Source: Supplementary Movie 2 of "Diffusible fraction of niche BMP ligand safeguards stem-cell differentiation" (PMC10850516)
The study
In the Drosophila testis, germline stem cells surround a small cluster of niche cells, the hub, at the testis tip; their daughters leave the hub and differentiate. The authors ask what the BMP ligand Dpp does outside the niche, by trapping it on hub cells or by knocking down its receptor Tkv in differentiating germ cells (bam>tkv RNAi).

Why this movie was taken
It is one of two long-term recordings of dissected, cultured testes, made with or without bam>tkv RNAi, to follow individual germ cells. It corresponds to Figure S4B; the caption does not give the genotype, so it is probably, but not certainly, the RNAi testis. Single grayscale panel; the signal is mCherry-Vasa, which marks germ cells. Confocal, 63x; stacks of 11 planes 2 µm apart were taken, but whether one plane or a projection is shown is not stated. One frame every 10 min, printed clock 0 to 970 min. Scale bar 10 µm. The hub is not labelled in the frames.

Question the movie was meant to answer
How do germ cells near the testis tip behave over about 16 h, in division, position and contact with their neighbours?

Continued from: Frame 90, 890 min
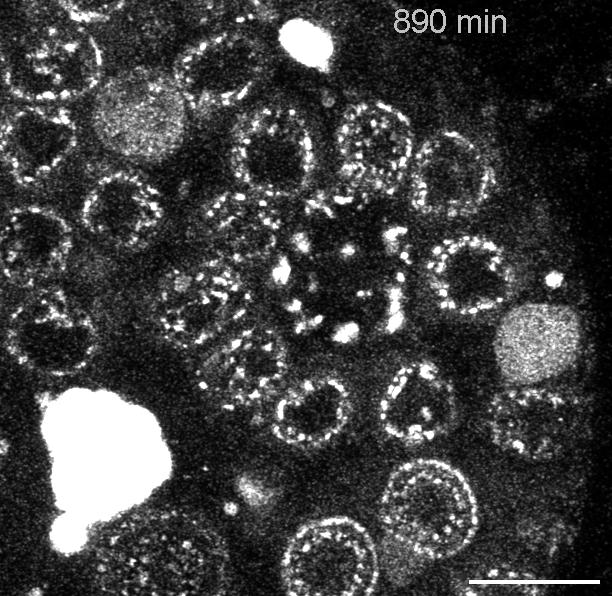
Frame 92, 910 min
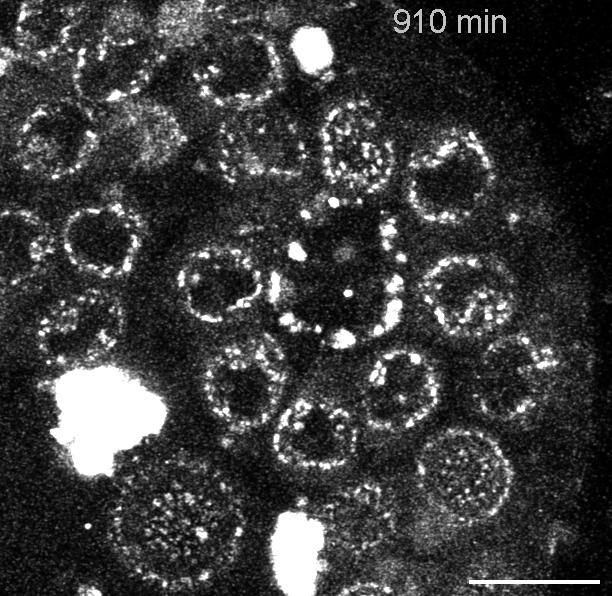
The suspected mitotic entry beside the hub at 890 min was probably only a change of depth. Two germ cells that showed scattered granules there each have a single complete Vasa ring by 900 min, with no paired daughters. The nuclei remain pliable: the one below the hub indents at 900 and partly rounds out by 910, while another, farther around the hub, develops a new dent.

The presumed dying material also looks displaced rather than digested. A dense ellipse reappears below the hub by 910, probably the one lost at 890, although a different body cannot be excluded. The large dense mass and the adjacent spermatocyte-like nucleus both shift about 2-4 µm hubward, reversing the earlier drift. The mass's section shrinks from about 80 to 50 µm² and becomes more angular, but its lobe stays attached, so fragmentation is not established. On the opposite side, a paler mass vanishes within 10 min as a ringed nucleus moves into its place.

At the hub, the germ cells' Vasa bodies form a more continuous arc along the lower border, still reshaping without leaving the contact.

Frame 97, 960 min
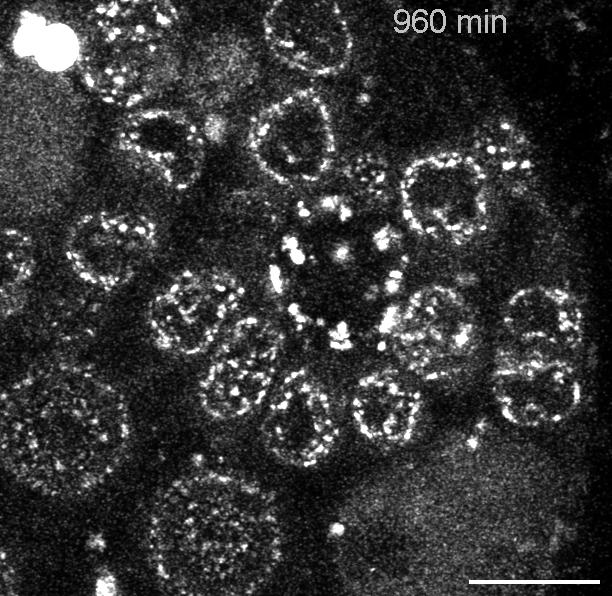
The presumed stem cells stay ranged around the hub, and no division is convincing. One nucleus below and beside the hub slides about 3 µm outward and along the border by 960 min and turns granular, while another, behind a Vasa plate, flattens by 950 and becomes a hazy granular disc; mitotic entry is possible, but grazing sections are likelier. At the far edge, two nuclei already separate at 930 end up pressed flat together, so close packing, not fresh division, makes this pair. The Vasa arc at the hub breaks into clumps that keep to the border, with one over its interior.

The dense mass narrows, regains lobes and is gone by 960. A neighbouring spermatocyte-like nucleus passes from disc to ring and back meanwhile, and a second moves in, so depth drift explains this better than digestion. A faint, even Vasa-filled region at least 16 µm across replaces a ringed nucleus from 930, perhaps another dying cyst or out-of-focus signal.

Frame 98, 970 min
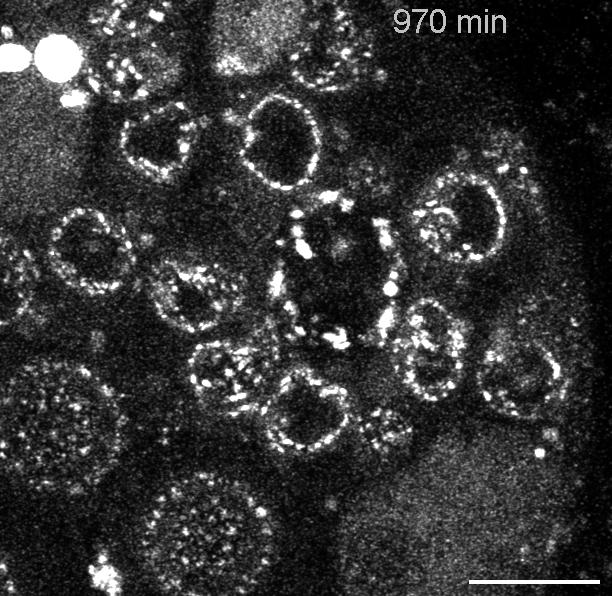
The germ cells end the recording still ranged around the hub, with one possible late division left unresolved. The nucleus that had become a hazy disc behind a Vasa plate now has an elongated outline, about 4-5 by 8 µm, crossed by a bar of granules. This could be two young daughter nuclei pressed together, or one folded nucleus. The long axis lies roughly along the hub border rather than away from it, unlike the usual stem-cell division, so I favour a fold or overlap, but no later frame can test it.

Next to it, another hub-facing nucleus keeps its ring but gains a granular inward fold on its hub side. One nucleus of the flattened far-edge pair disappears while a Vasa-filled mass enters above the hub, again fitting depth shifts. The Vasa bodies line both sides of the hub more continuously: one rounded clump now lies as a plate along the border, and the interior one fades. This supports lasting attachment at the contact despite constant reshaping.

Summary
Germline stem cells normally ring the hub, which keeps them undifferentiated through Dpp and other short-range signals, while displaced daughters divide as spermatogonia. Here germ cells surround a Vasa-free space, 10-12 µm across, that is probably the hub, and they keep this arrangement from 0 to 970 min. I read seven probable divisions from loss of perinuclear nuage followed by paired nuclei. Six were beside the hub: four in the first two hours (0-40, 10-60, 50-80 and 90-120 min), then 400-420 and 650-760 min. Most lay along an axis leading away from the hub. The seventh was about 10 µm away (420-500 min). Daughters stayed nearby while they could be followed. One outer daughter slid about 8 µm around the hub by 500 min, and another cell moved about 6 µm along the border by 760. Nuclei dented and rounded repeatedly without visible harm. Vasa bodies kept reshaping along the hub border. Evenly Vasa-filled masses, probably dying germ cells or cysts, came and went throughout, with the largest saturated one at 880-890 min. Depth drift explains many appearances and losses.

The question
The movie answers this partly. It shows division best. In other live testes stem cells divide about every 14 h, with a range of 10-22 h (PMC11190578), so several divisions around one hub in 16 h would not be unusual; divisions outside the plane would be missed. It shows position partly: germ cells stay ranged around the hub, and some slide along it (500, 760 min). A nucleus moved hubward by 230 min, perhaps into a vacated place, but I saw no convincing cyst break-up and return to the niche. Contact is inferred only from nuclear position, because membranes, hub, cyst cells and intercellular bridges are unlabelled. With an uncertain genotype and no identified control, the movie cannot show what Tkv loss does.

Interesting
Vasa bodies line the hub throughout, most clearly at 230 and 970 min. They could be nuage anchored at the germ cells' hub-facing side, or germ-cell material in hub lysosomes, where acid-stable mCherry persists; stem-cell Tkv is known to be taken into hub lysosomes (PMC7769618). I am confident of the location but not the identity. Hub-membrane and lysosome markers, an acid-sensitive Vasa tag and photobleaching would separate these.

Four of the seven probable divisions fall in the first two hours, and none was convincing from about 130 to 390 min. This could be chance, divisions hidden at other depths, or slowing in culture. I have low confidence in a real slowing. A mitotic marker in full stacks would test it.

Saturated Vasa-filled bodies peak late, at about 96 µm² of the field at 880 min against no more than about 26 µm² before 840, but fall to about 13 µm² by 970. This is a transient, not steady accumulation, and may largely be depth drift. The paper's companion recording also gains bright masses late, so culture or light could contribute, whatever the genotype. Death reporters, full stacks and identified controls would test it.

Nuclei about 10 µm across, probably spermatocytes, lie within roughly 20 µm of the hub by 630 min. One carries a large rim granule like a piNG-body (PMC9002060), which supports that identity. Their closeness could mean a shortened spermatogonial zone, or simply tissue shift or flattening. I am moderately sure of their identity but unsure of the cause. Bam and spermatocyte markers, with distances measured in three dimensions against controls, would decide.

